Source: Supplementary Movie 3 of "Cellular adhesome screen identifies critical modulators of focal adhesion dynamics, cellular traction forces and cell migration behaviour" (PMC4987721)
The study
The authors use siRNA to knock down adhesion and cytoskeleton genes in human MCF7 breast cancer cells, and test selected genes in assays of focal adhesions, cell migration and traction force.

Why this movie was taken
It is one of five migration movies (a mock control and four knockdowns). The cells are MCF7-IGF1R, which overexpress the IGF1 receptor, transfected with siRNA against PPP1R12B (MYPT2, a myosin phosphatase target subunit), on collagen-coated glass, serum-starved and stimulated with 100 ng/ml IGF1. Single panel, grey differential interference contrast (DIC), 20x objective; no fluorescence is shown, though nuclei were also stained with Hoechst for tracking. The printed clock runs from 00:00 to 08:03, read as hours:minutes, so about 7 min per frame over 70 frames (the methods say 10 to 14 min). The methods describe 3 h before and 7 h after IGF1; when IGF1 was added in this movie is not marked. No scale bar; the methods give 0.64 µm per camera pixel, but the movie may be rescaled.

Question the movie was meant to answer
How do cells lacking PPP1R12B behave and move when stimulated with IGF1?

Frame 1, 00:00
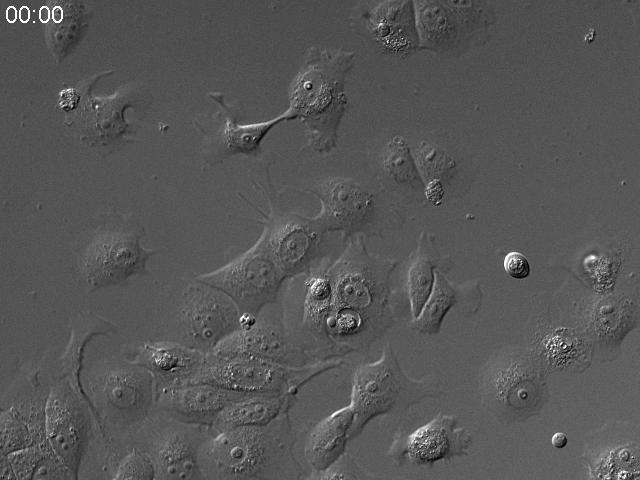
These MCF7 cells are epithelial breast cancer cells that normally form E-cadherin-linked islands and grip collagen through integrin adhesions. Movement requires actin polymerisation to push a thin lamella forward while myosin II pulls up the rear. IGF1, acting through the overexpressed receptor, is known to drive PI3K and Rac signalling and so promote protrusion. PPP1R12B helps target PP1 phosphatase to myosin, where it removes the activating phosphate from the light chain. Its loss could therefore raise tension, hinder protrusion or delay rear release, although the related MYPT1 may compensate.

At the start, most cells are well spread, with nucleoli and perinuclear granules visible in thick centres surrounded by faint, thin lamellae. Some adhere in a loose central island and others sit alone or in pairs. Concave edges between anchored corners suggest cortical tension; fine spikes above the island could be retraction fibres or filopodia, and a taut process joins two cells near the top. A few refractile round cells are poorly attached, either dying or mitotic. Within the island, a granular body lies in a vacuole-like space, possibly an engulfed cell or debris. One frame cannot show movement, whether IGF1 has acted, or which features come from the knockdown.

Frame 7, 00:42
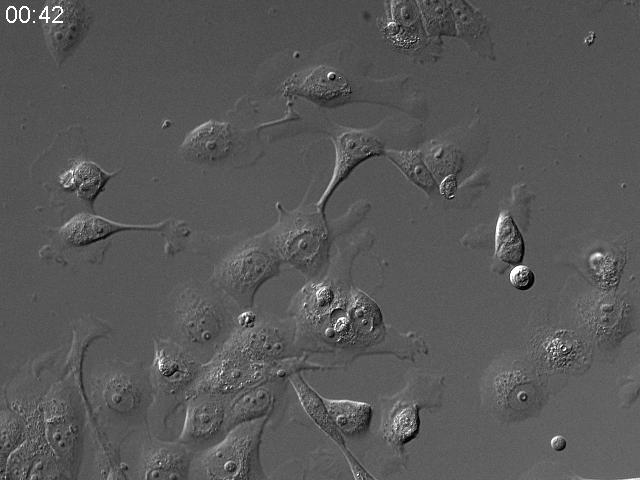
Many of these cells are now strongly motile, cycling between pushing out a lamella and pulling the body or the protrusion back. The cell below the island draws a side lamella into a long, tapering arm by 00:35, then loses it within one frame and becomes compact. This suggests myosin II tension built up until adhesions at the tip let go. The vacuolated cell also extends and shortens an arm, while its granular body travels with it, supporting internalisation. The neighbouring pair migrates as a unit and reaches the refractile round cell, so its cell-cell junction holds under traction. An upper island cell advances to join another pair while a stretched tether still links it to the island; the process between the two top cells thins and kinks as they separate.

Cells at the right stay disc-shaped and nearly stationary, probably unpolarised. Retraction is clearly possible after PPP1R12B siRNA. Mock-transfected cells in the companion control movie also go from flat to elongated and taut within the same first 40 minutes, so this activity is not specific to the knockdown. IGF1 is the likely shared cause, but its addition is not marked.

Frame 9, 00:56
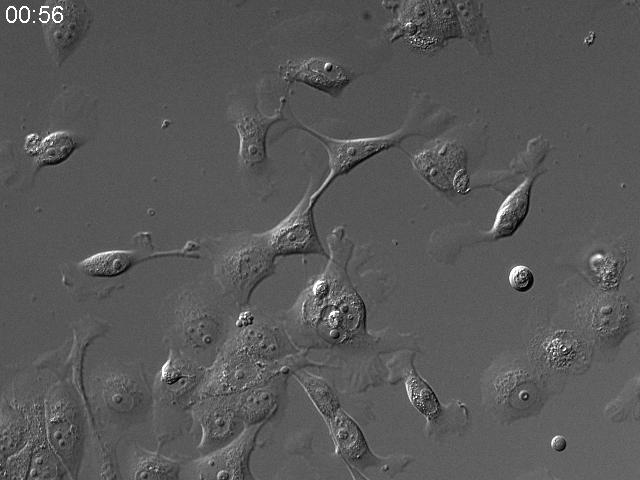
The motile cells now break and remake contacts within minutes, so adhesion, protrusion and contraction are all turning over quickly. The left-hand pair draws its contact out to a thin tether at 00:49 and is apart by 00:56, as traction probably overcomes the junction. The triangular upper cell instead holds its tether, and the island cell at the other end is pulled into a concave triangle, suggesting tension passes between them.

A second compact cell below the island, separate from the one that lost its arm, stretches out, then swings its axis round, with thin lamellae at both ends by 00:56. This suggests competing protrusive fronts, perhaps from unstable Rac polarity. The cell that lost its arm settles instead against the neighbour that hangs from the island. The vacuolated cell spreads a thin fan that then folds into ruffles, probably where adhesion fails. The migrating pair leaves the round cell with its two bodies pressed into one spindle-shaped outline; two bodies were still visible at 00:49, so the junction probably holds. The disc-shaped cells stay put, so motility varies even within this siRNA-treated culture.

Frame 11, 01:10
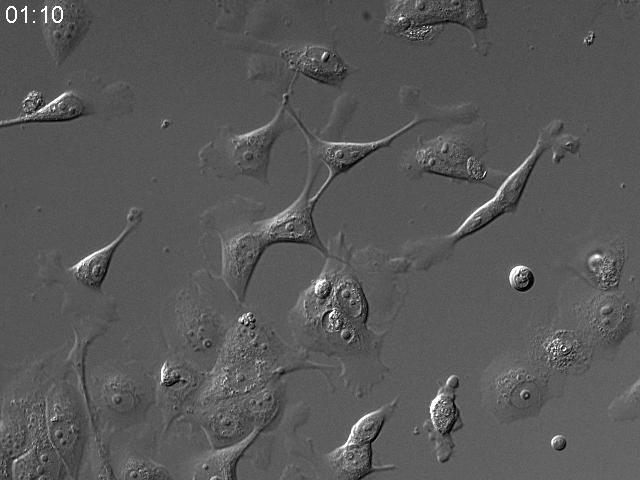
The motile cells are now dominated by contraction, with rear or junction release followed by recoil, so PPP1R12B siRNA has not blocked detachment. The two-cell chain hanging from the island loses its upper anchorage by 01:03, and the freed cell springs back into a rounded shape before extending a pointed process by 01:10. Stored myosin II tension probably drives this recoil. The cell beside the vacuolated cell pulls away to a spindle with a trailing tail, then collapses into a compact body with bleb-like lobes, suggesting high cortical pressure and weak adhesion. The vacuolated cell then advances a lamella near that vacated space; contact-inhibited repulsion could explain this, but so could chance.

The left-hand cell reels in its long tail while keeping a broad lamella opposite, whereas the upper-left cell advances steadily, drawing out a taut tail. The right-hand spindle lengthens and its lamella meets the vacuolated cell's; two nuclei now lie along its length, so it is still the pair, pulled out in single file. The tethered network holds under tension, and the disc-shaped cells barely move.

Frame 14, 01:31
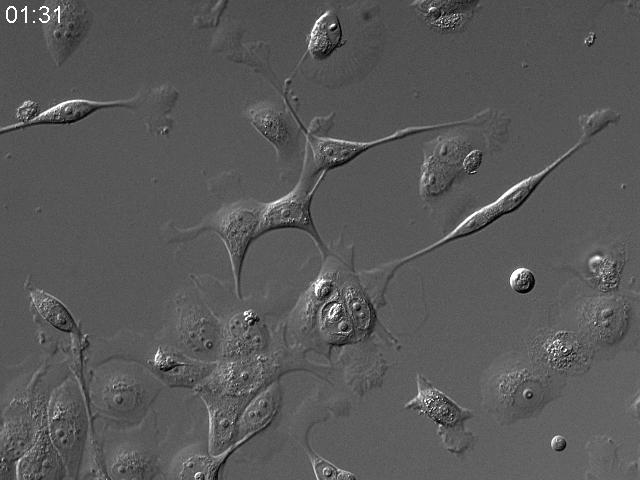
Several motile cells are now being stretched, because opposing lamellae pull while the cell body lags. The right-hand spindle draws out thin necks at both ends, each tipped by a small lamella, yet its swellings shift little. The upper-left cell's front also outruns its body, its tail still anchored, so its advance is less steady than I noted. Slow rear release after PPP1R12B loss could contribute, but other cells let go readily: the network's left member drops its tether by 01:24 and draws in toward the network.

The compact blebbing cell respreads by 01:31 with spikes and a new lamella, so its collapse was reversible, probably a contractile episode rather than death. The left-hand cell rounds by 01:17, then re-elongates and meets the long process below, whose lamella has collapsed, possibly through contact inhibition.

The "vacuolated cell" now shows a sharp line between two compartments, so it is probably two apposed cells: one with a two-nucleolus nucleus, and one whose nucleus lies against the vacuole. The granular body still sits in its crescent-shaped space inside the second cell, so engulfment remains likely. The group's right lamella has withdrawn, leaving a retraction fibre. The disc-shaped cells remain still.

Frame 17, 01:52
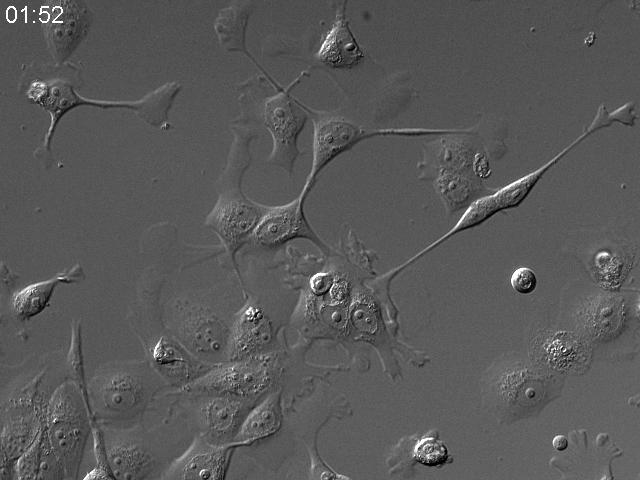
Contraction and detachment now redirect the motile cells as much as protrusion does. The upper-left cell loses its tug-of-war: its body slips back toward its tail while the front lamella stays attached. It grows a side process by 01:52, when the tail has gone, so its polarity has split rather than sustained the advance I described earlier.

The left-hand cell leaves the long process by 01:38, rounds up and shifts away, which fits contact-inhibited repulsion. By 01:52, however, it is extending back toward open space. Lower in the network, the left cell of an apposed pair (not the cell that dropped its tether earlier) withdraws one arm while pushing out a long, broad lamella at right angles, probably reflecting a new Rac-driven front. The top cell's tether parts by 01:45 and leaves a short stub on the network, so its traction exceeded that link's strength.

The formerly blebbing cell moves off, then rounds again, suggesting repeated contraction with weak adhesion. The stretched spindle still holds, and is now touched by its neighbour's lamella. The right-hand discs remain still. Mock-control cells have formed a similar network of taut, elongated cells by this clock time, so such contractility does not require PPP1R12B loss.

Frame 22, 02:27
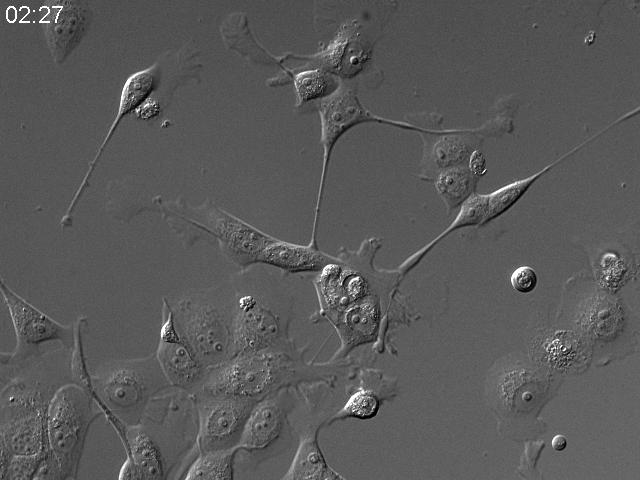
Several motile cells replace their leading fronts here, withdrawing one protrusion as another takes over. The network's left member pushes its broad lamella almost to the upper neighbour by 02:06, then collapses it to a spike by 02:13 and loses it by 02:20. Meanwhile its thin leftward process gains a lamella, and the cell pair lines up along that axis. Competition between fronts for Rac and actin could explain the switch, as could contact inhibition. The neighbour, however, was already withdrawing its own process at 01:59; it then rounds up against the upper network.

The upper-left cell gives up its stuck front and builds a new lamella nearby, while its side process stretches into the tail. The split polarity I noted has therefore resolved.

The vacuolated group draws in its margins, leaving fibres, probably through myosin contraction. A clearer division between the spindle's swellings favours two cells. The formerly blebbing cell elongates again and probably becomes the compact cell now tethered below the island. The discs remain still.

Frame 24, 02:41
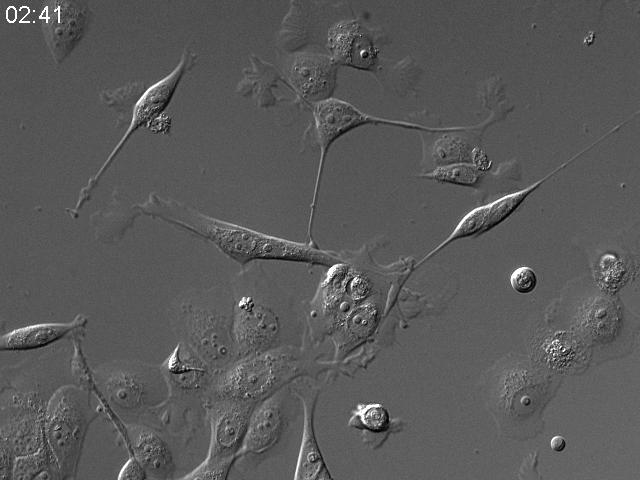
Contraction again outlasts adhesion in the most motile cells, and contacts give way. The compact cell below the island elongates at 02:34, with a lamella ahead and its tail still tethered to a lower island cell. By 02:41 the tether has gone and the cell has rounded up, with only small ruffles left. Myosin II tension probably broke the link, while weak front adhesion let the body collapse.

In the cell pair beside the stretched spindle, the lower cell narrows and separates from it, and the spindle becomes slimmer. This fits contact-inhibited repulsion, or simply recoil.

Other cells move the opposite way. The upper network's rounded cell flattens as new lamella spreads, while its triangular neighbour loses its broad upper connection. The vacuolated group re-covers its left margin with thin lamella, so its earlier withdrawal was reversible.

The upper-left cell's front narrows to a point as a side lamella appears, so the polarity I called resolved has split again. The triangular left-hand cell becomes a spindle. The discs remain still.

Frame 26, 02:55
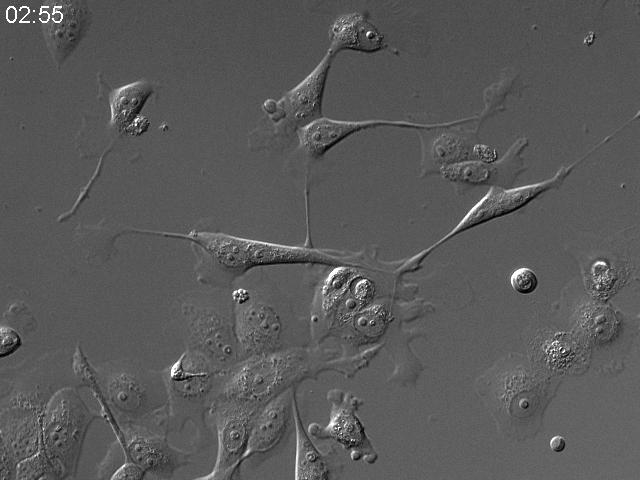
Contractility dominates again, and the compact cell below the island shows it as blebbing. Clusters of rounded blebs inflate at both its ends by 02:48, then rearrange as it shifts toward the island by 02:55. Myosin-driven pressure probably detaches membrane from cortex; its earlier respreading makes death less likely, though not excluded.

The upper network reverses its recent flattening. Its broad lamellae shrink to narrow arms by 02:48 and are mostly gone by 02:55, while the process on its left curls into bleb-like lobes. The two upper cells stay joined by a drawn-out neck, so that junction bears load.

The left-hand spindle reaches the long process, then recoils into a rounded body within one frame, again fitting contact repulsion or failed adhesion. The stretched spindle draws its lower arm back along the vacuolated group's margin but still touches it by a thin tip, and finger-like lamellae spread from that margin.

Such contractility is compatible with PPP1R12B loss, but the mock culture is also strongly contracted at this time, so it is no evidence for it. The discs remain still.

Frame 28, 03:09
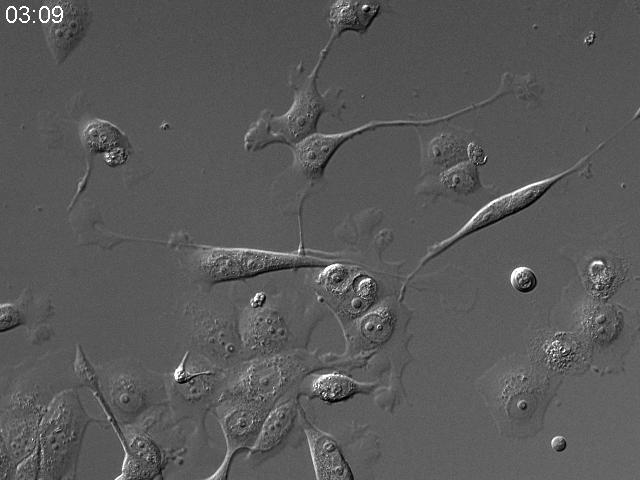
The blebbing cell below the island regains adhesion and polarity, so its blebbing was a reversible contractile state rather than death. By 03:02 its blebs have gone, and it has stretched a tail toward a lower island cell and an arm toward the vacuolated group. By 03:09 it has let go behind and sits as a compact spindle against the island, its arm ending in a small lamella. Actin has probably re-engaged adhesions at the front while myosin pulls up the rear.

The upper network's middle cell first narrows, then respreads with several lamellae as its neck to the departing top cell thins, so that junction still holds. A fan also grows near the right end of the "long cell", which is really the lower network pair stretched out in line: it contains two nuclei, and its two bodies were separate earlier. The name therefore covers a leader and a follower that have stayed joined.

The vacuolated group withdraws its left margin into a concave edge, suggesting tension between remaining anchors. The upper-left cell slips back toward its shortening tail, then rounds amid thin lamella. The discs remain still. Rear release is clearly possible here, though its rate needs comparison with the control.

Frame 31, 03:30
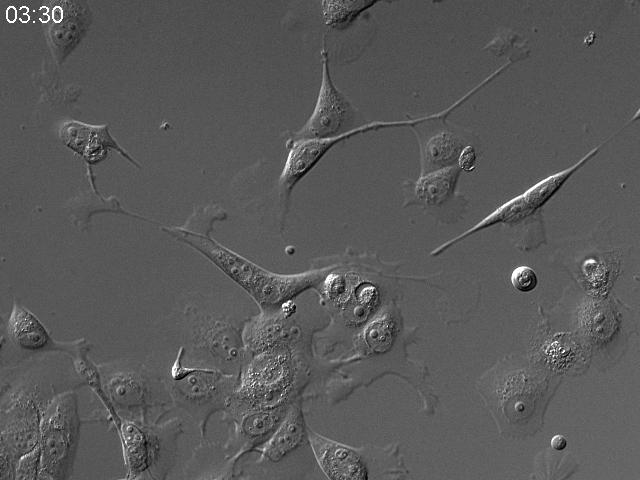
Contact with the island now stabilises one of the most restless cells, while an outlying link breaks. The formerly blebbing cell withdraws its arm and rounds onto the island's edge by 03:16. By 03:30 it has spread as a granular mass over the island cells, and probably gains cell-cell adhesion it lacked on collagen alone, though it may simply overlie them. The long cell bends toward the island and gains a broad link to its upper cell by 03:23, replacing its right fan with a low ruffled margin.

The upper network's tether to the long cell thins and snaps by 03:30, leaving a bead, and its lobed left process is reeled in; both fit contraction exceeding adhesion. The neck to the top cell is drawn down to a fine fibre beyond a swollen tip, but no break is visible.

The stretched spindle frees its lower arm, then sprouts a side lamella, suggesting Rac activity reappearing after release. The upper-left cell extends a new side process while its tail holds, its tip now resting on the long cell's left lamella. The left-hand cell re-elongates and meets the long process again, without recoil so far. The discs keep their places, although the lowest has drawn in to an angular outline, so its edge is not inert.

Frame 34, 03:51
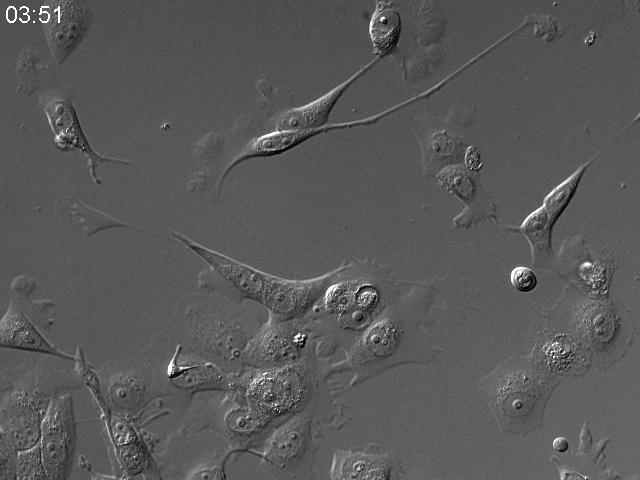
Tension pulls many of these cells straight, but several cell-cell links now withstand it. The top cell moves back into view and rounds up by 03:44 while its lamella persists on the far side. Its link to the upper network has thickened from a fibre into a taut arm, so that junction carries load. The network's long process loses its kink by 03:51, probably as a side anchor lets go, while its tip advances; the lower cell's large opposite lamella has by then shrunk to remnants.

The stretched spindle reels in its lower arm within one frame, then bunches into two clear lobes, as expected for two joined cells. The lower cell of the neighbouring pair sends a lamella toward it, which has narrowed to a ruffled arm by 03:51.

The upper-left cell's tail comes free of the long cell's left lamella at 03:51, and that lamella at once narrows to a triangle on its thin strand, suggesting the two had been pulling on each other. The lowest island cell also detaches, so knockdown cells still release. The left-hand cell keeps its contact while growing a new lamella elsewhere, weakening automatic contact repulsion. One disc protrudes locally; the disc bodies stay put.

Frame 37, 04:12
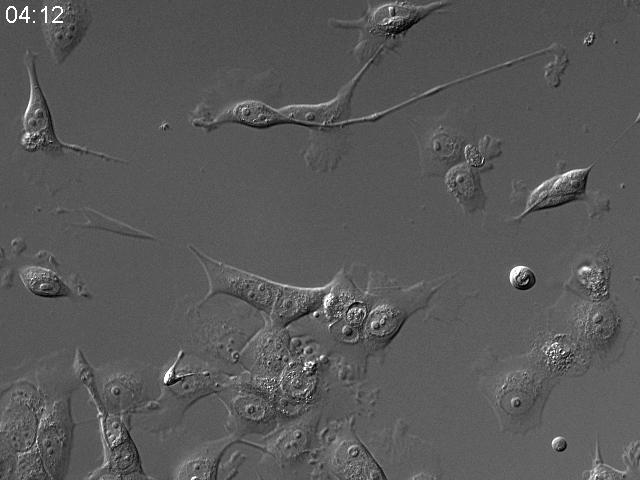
Contraction outruns adhesion again, and the long cell appears to leave part of its front behind. The strand to its left lamella fades after 03:58; by 04:05 the lamella lies apart as a nucleus-free, pointed sheet. Its near end slides toward the cell, so an unresolved strand may still pull on it. The cell's own end opens into a concave edge between two corners.

The left-hand cell breaks its contact with the long process between 03:58 and 04:05, then shortens and rotates. That contact was only temporary, so contact repulsion remains possible. The stretched spindle frees its lower arm by 04:12 and compacts into two apposed bodies, again favouring two cells. The vacuolated group draws its right lamella into a tapering arm.

In the upper network, the lower cell swings its front upward and spreads a new lamella, lining up with its neighbour, while the top cell respreads with several processes. The knockdown cells thus release and repolarise; the discs remain still.

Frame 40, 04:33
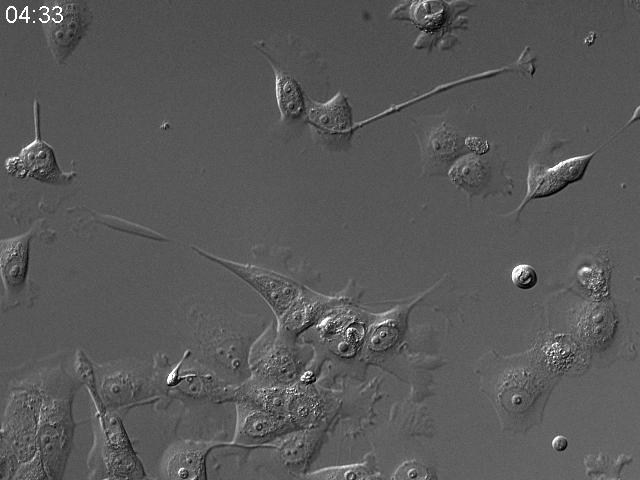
Contraction breaks the link between the top cell and the upper network, and each partner then reorganises separately. The shared arm stretches until 04:26 as the top cell rounds up. By 04:33 it has gone, the network cell has recoiled to a blunt, concave edge, and the top cell has petal-like lamellae on several sides. Protrusion there is thus active but unpolarised, perhaps because Rac is no longer biased to one front. The network's left member also swings its front upward, while the long process shortens but keeps a small fan at its tip.

The long cell releases its lower corner by 04:19 and tapers to a point. Its nucleus-free sheet narrows and slides closer, aligned with that point, strengthening the case for a hidden strand. The upper-left cell reels in its side process and becomes compact, with bleb-like lobes.

The vacuolated group spreads ruffled lamellae toward the island. The left-hand cell departs outward and re-elongates. The discs remain still.

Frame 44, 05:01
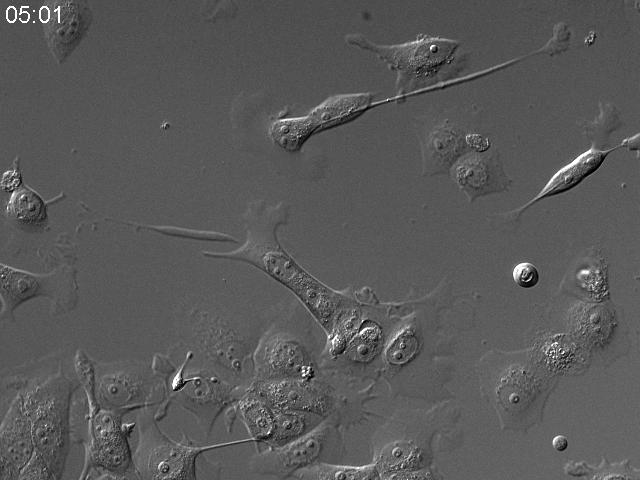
The long cell repolarises. A new lamella begins beside its pointed front and becomes a broad fan by 04:54, while the point shortens. By 04:47 the cell has let go of the island cell behind it, leaving a smooth concave edge, so protrusion and rear release work together here. The nucleus-free sheet slides past the point to reach the fan's base. This weakens my idea that a strand from that point was pulling it; an attachment elsewhere, or a crawling cytoplasmic fragment, would fit better.

In the upper network, the left member loses its upward front by 04:40 and rounds up. The top cell respreads and heads back toward the pair. Their lamellae come close at 04:54, then the pair's lamella withdraws and its bodies line up with the long process. Contact inhibition or tension along the process could explain this.

The upper-left cell loses its upright process within one frame and shifts downward. The stretched spindle slims, then fans out at its far end. The discs remain nearly stationary.

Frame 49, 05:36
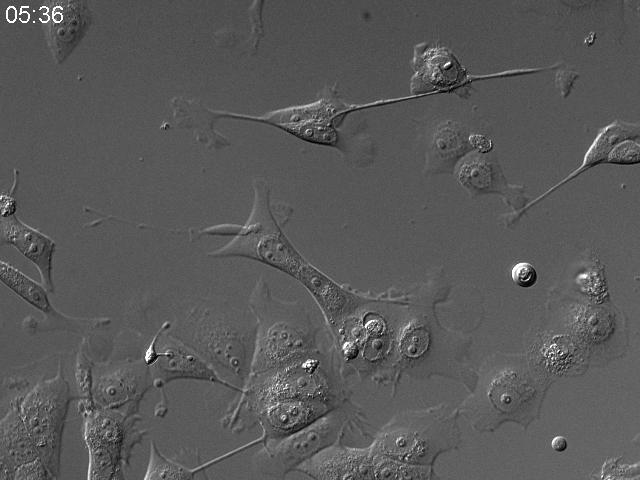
Contraction, detachment and respreading follow one another within minutes here. In the island, a lower cell that has already begun to pull in its left margin at 05:01 narrows further by 05:08, becomes compact and irregular by 05:15, then flattens again by 05:29. This reversible episode probably reflects a burst of myosin II tension. Its upper neighbour meanwhile extends a lamella. The spindle beside them stretches into a taut link with the island, while its other tail breaks into beads after 05:22, probably because a thin membrane tube became unstable.

The long cell's fan narrows to a pointed front. The nucleus-free sheet slides across the fan's margin until its inner end, now a beaded knob, stops there by 05:29; its outer end keeps drawing in away from a beaded fibre, so the sheet shortens. That fits a contracting fragment now held at the cell, whether it was hauled there or crawled.

The upper pair grows a long, lamella-tipped arm opposite its old process, whose fanned tip remains extended, so the pair is pulled out along two opposed fronts. The top cell settles across that process and rounds up amid ruffles. The stretched spindle shortens into its two adjoining bodies, while its lower arm meets a lamella from the neighbouring pair. The discs remain nearly stationary.

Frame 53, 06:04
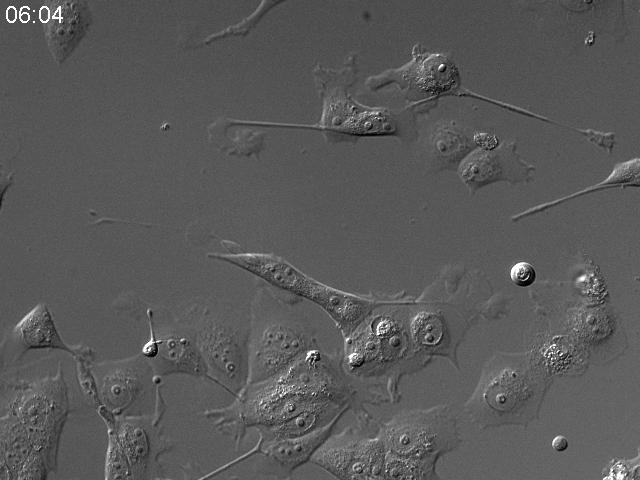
Contractile release at shared links again lets the cells repolarise. In the upper network, the pair's body shifts toward the top cell until their link parts between 05:57 and 06:04. The pair then has a blunt rear and a new upward lamella, while its opposite arm keeps only a shrunken tip. The process beyond the top cell kinks there from 05:43, so that cell bears its tension, and its fanned tip continues outward.

The long cell loses its upper prong within one frame and straightens to a single point, fitting sudden anchor failure under myosin tension. The nucleus-free sheet, first gathered into a thick oval across the front, flattens in that same frame to a faint outlined flap that stays joined to the cell's flank. It was therefore probably held taut by the prong's tension, and was not simply shed.

The lower left-hand cell rounds at 05:43, then respreads while holding the island, even as its thread to the departing upper neighbour disappears by 06:04. Beside the stretched spindle, the neighbouring lamella withdraws from its arm. The discs stay nearly stationary.

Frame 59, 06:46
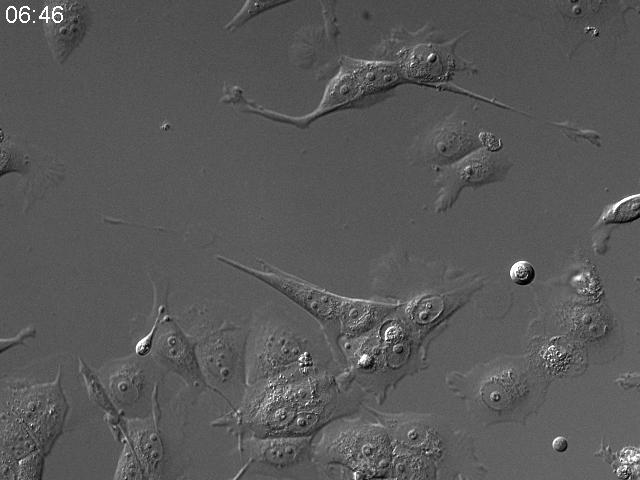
The upper network rejoins, so parting there did not cause lasting repulsion. The pair moves toward the top cell, touches it by 06:18, and then shares a broad boundary, probably reinforced by E-cadherin. Its far arm regrows a forked lamella, which swings outward until the arm is sharply bent by 06:46, suggesting an adhesion holding the corner. Beyond the top cell, the opposite process thins and its fan fades.

The long cell's body slips back toward the vacuolated group while its tip stays anchored, so the former front now acts as a tail. The nucleus-free flap stays on its flank until 06:32, thins to a strip by 06:39 and is almost gone at 06:46. It was therefore probably drawn back into the cell, though it might have been lost along its edge.

The stretched spindle's arm shortens gradually, then recoils within one frame by 06:46, consistent with myosin tension and anchor failure. The neighbouring pair's lower cell turns its lamella toward open space. At the left, the triangular cell departs and its link to the spindle breaks. The disc bodies stay put.

